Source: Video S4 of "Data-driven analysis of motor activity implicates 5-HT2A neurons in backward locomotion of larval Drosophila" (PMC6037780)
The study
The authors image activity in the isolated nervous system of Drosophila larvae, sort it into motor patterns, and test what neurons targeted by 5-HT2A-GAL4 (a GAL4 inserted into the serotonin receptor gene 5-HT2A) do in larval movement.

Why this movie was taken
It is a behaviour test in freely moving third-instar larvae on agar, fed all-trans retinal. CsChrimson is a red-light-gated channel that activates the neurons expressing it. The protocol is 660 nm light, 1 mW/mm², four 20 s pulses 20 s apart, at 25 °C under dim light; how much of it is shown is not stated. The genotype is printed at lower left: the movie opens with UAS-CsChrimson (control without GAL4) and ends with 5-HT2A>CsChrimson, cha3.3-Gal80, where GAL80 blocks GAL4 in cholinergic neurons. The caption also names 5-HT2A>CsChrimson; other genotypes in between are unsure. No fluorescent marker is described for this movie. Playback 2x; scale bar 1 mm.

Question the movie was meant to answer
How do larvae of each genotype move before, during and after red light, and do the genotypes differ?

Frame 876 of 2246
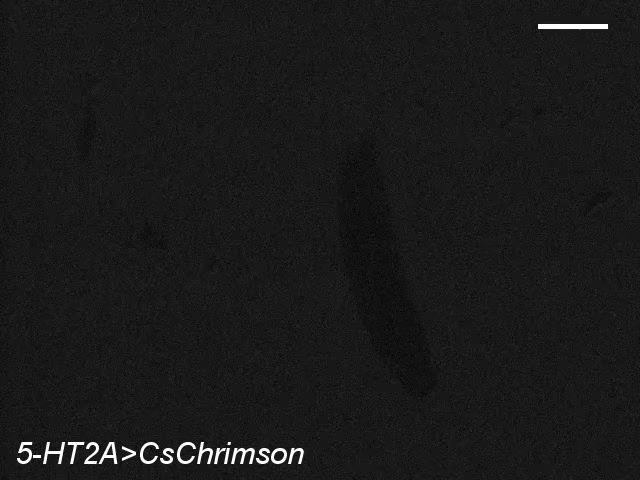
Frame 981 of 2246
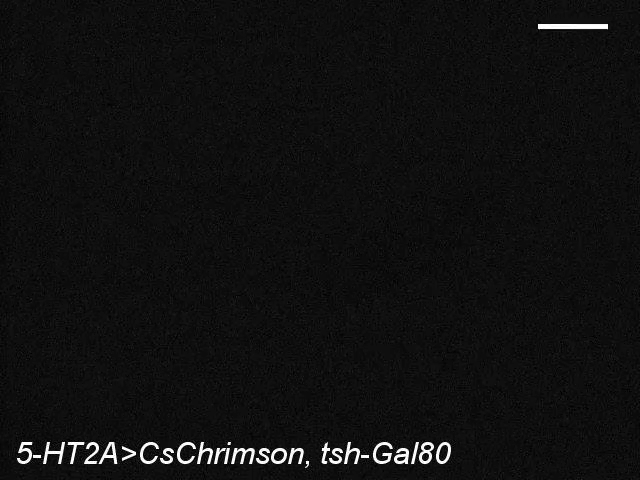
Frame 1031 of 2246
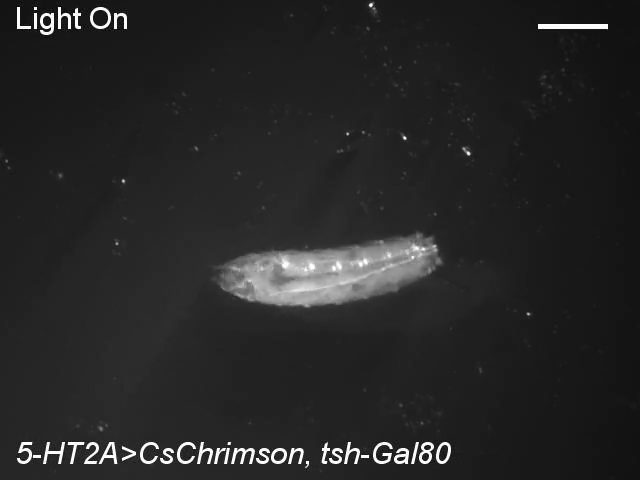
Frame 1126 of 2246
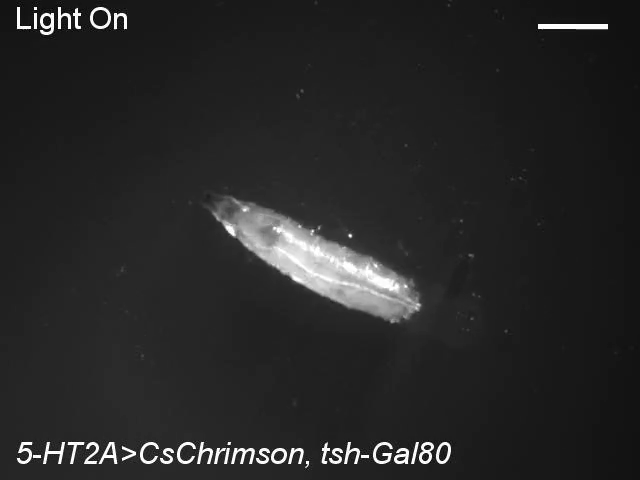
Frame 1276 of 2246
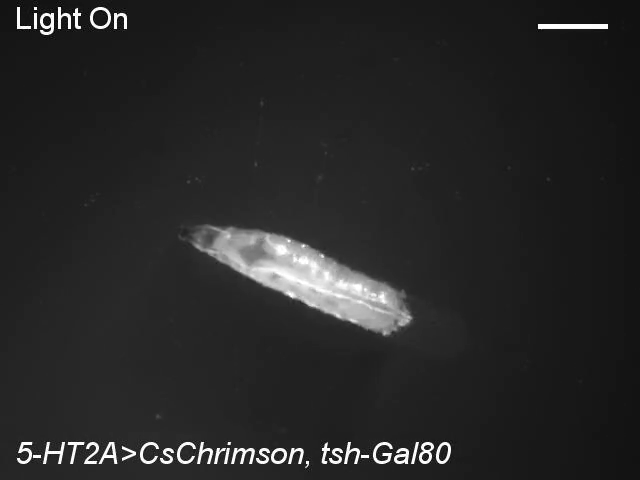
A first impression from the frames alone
Targeted neurons left active in the brain do not reverse the larva, suggesting an entry point other than the known brain descending command cells. Seen: the tsh-Gal80 larva keeps an even forward pace through the lit stretch with no backward stride. Established: brain descending MDNs can drive larval retreat, and they still do so when tsh-expressing cells are removed from the activated set (PMC6097840). Inference: if CsChrimson persists in the targeted brain cells, the reversal here starts from tsh-expressing cells, perhaps ascending or local nerve-cord neurons, which may act in parallel to or upstream of the descending command. Expression is not visible in this movie.

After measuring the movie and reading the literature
Blocking nerve-cord activation stops light-driven backward crawling
When the light switch is kept out of most nerve-cord cells, the one fly larva filmed keeps crawling forward in red light instead of backing up, a result the authors already measured in groups of larvae and linked partly to two nerve-cord cell types.

The tests that would decide the reader's main idea are missing: no MDN overlap, MDN silencing, local nerve-cord activation or brain-removed preparation is available here. Tracking in the dark was tried and failed, so behaviour before light rests on viewing alone.

What is seen is solid but small. In light, the single tsh-Gal80 larva advances about 13.8 mm head-first with no backward tail step, while the single unrestricted larva retreats about 8.1 mm tail-first in about 15 backward steps, by the same measurement. Seven of 70 speck matches in the tsh stretch were dropped; all seven frames were viewed and show no reversal. Before light the tsh larva also crawls forward. That is 1 larva and 1 pulse per genotype.

The first half of the interpretation, that reversal depends on tsh-expressing cells in the nerve cord, is the authors' own conclusion. They report lost Seta and Leta expression and significantly reduced reversal, plotted in Fig 6b with n=9 against n=10 and imaged in Fig S5. They go further: flip-out larvae with Seta (13) or Leta (9) reverse more, and three other targeted types show no significant effect.

Several measurements limit this. The tsh group still makes a median of about 3 backward waves, like controls, so "does not reverse" is true of this larva and not of the genotype. Some unrestricted larvae do not reverse. Seta- or Leta-positive larvae make only about 2-3 waves, against about 23 in unrestricted larvae, so these cells may be only part of the drive. TUN, a targeted type with anterior projections, showed no association, which weakens the reader's suggestion of ascending cells without excluding it.

The second half, that brain cells remain active but cannot cause reversal and that the entry point is other than MDN, is untested. Fig S5b shows residual subesophageal and tract label but no clear brain-lobe cell. One can infer that MDNs are not strongly targeted, because MDN labelling survives tsh-GAL80 and MDN activation without tsh cells still causes reversal. They could still be recruited downstream.

Other entry points are already known: anterior Wave neurons and ascending AMB neurons upstream of MDNs.

Verdict: confirmed observation, already reported and better explained in the source paper. The open question about MDNs is reasonable, but nothing in this movie bears on it.

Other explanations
1. Chance or background in this one larva. For: UAS controls score about 0.3, so one forward pulse is common; unrestricted larvae vary from 0 to about 57 waves. Against: the group difference is significant for waves and score. About 0.05 for the group effect; for this single larva it cannot be excluded.
2. tsh-Gal80 also removes relevant brain or subesophageal cells. For: the brain-lobe arbor in S5a has no clear counterpart in S5b. Against: subesophageal and longitudinal label remains; plane and brightness differ; others use tsh-GAL80 to restrict drivers to brain and SEZ. About 0.1, untested.
3. Suppressed sensory or muscle expression. For: most receptor GAL4 lines in the paper label these tissues. Against: 5-HT2A-GAL4 is described as the sparse exception. About 0.05, untested.
4. Ascending recruitment of MDNs (compatible with the best explanation). For: Leta has an anterior branch, though only toward T1. Against: TUN, a targeted T3 type drawn with anterior projections, shows no association with reversal (0 of 2 measures significant). About 0.2, untested.

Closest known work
- PMC6037780 (source; opened): nearest. Same genotypes, same assay, same conclusion about nerve-cord cells. Only the relation to MDN is left over, and this movie adds no evidence on it.
- PMC6097840 (opened, passages): MDN activation causes reversal, also with tsh cells removed; MDNs are cholinergic. Different driver.
- PMC7605633 (opened, passages): ascending AMB neurons act upstream of MDNs; MDNs are dispensable for dead-end reversal; MDN line seen with tsh-GAL80. Different cells.
- PMC12463391 (opened, passages): anterior Wave neurons in the nerve cord (A1-A3) evoke reversal. Different cells; shows nerve-cord entry points are known.
- PMC4637366 (abstract in search only): isolated larval CNS makes fictive backward waves.

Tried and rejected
- On-screen displacement: misleading because the stage follows the larva; specks used instead.
- First tracking script failed on a blob-less frame; rerun with trimmed windows.
- Numerical tracking in the dark: failed registration, not used.
- Reversal hidden in dropped steps: all 7 frames viewed, none visible.
- Mislabelled head in the unrestricted larva: rejected.
- "Targeted brain neurons stay active": not shown; S5b has residual subesophageal and tract label but no clear brain-lobe neuron.
- My earlier reading of the flip-out baseline score (0.15) was too low; enlarged Fig 6c gives about 0.21.

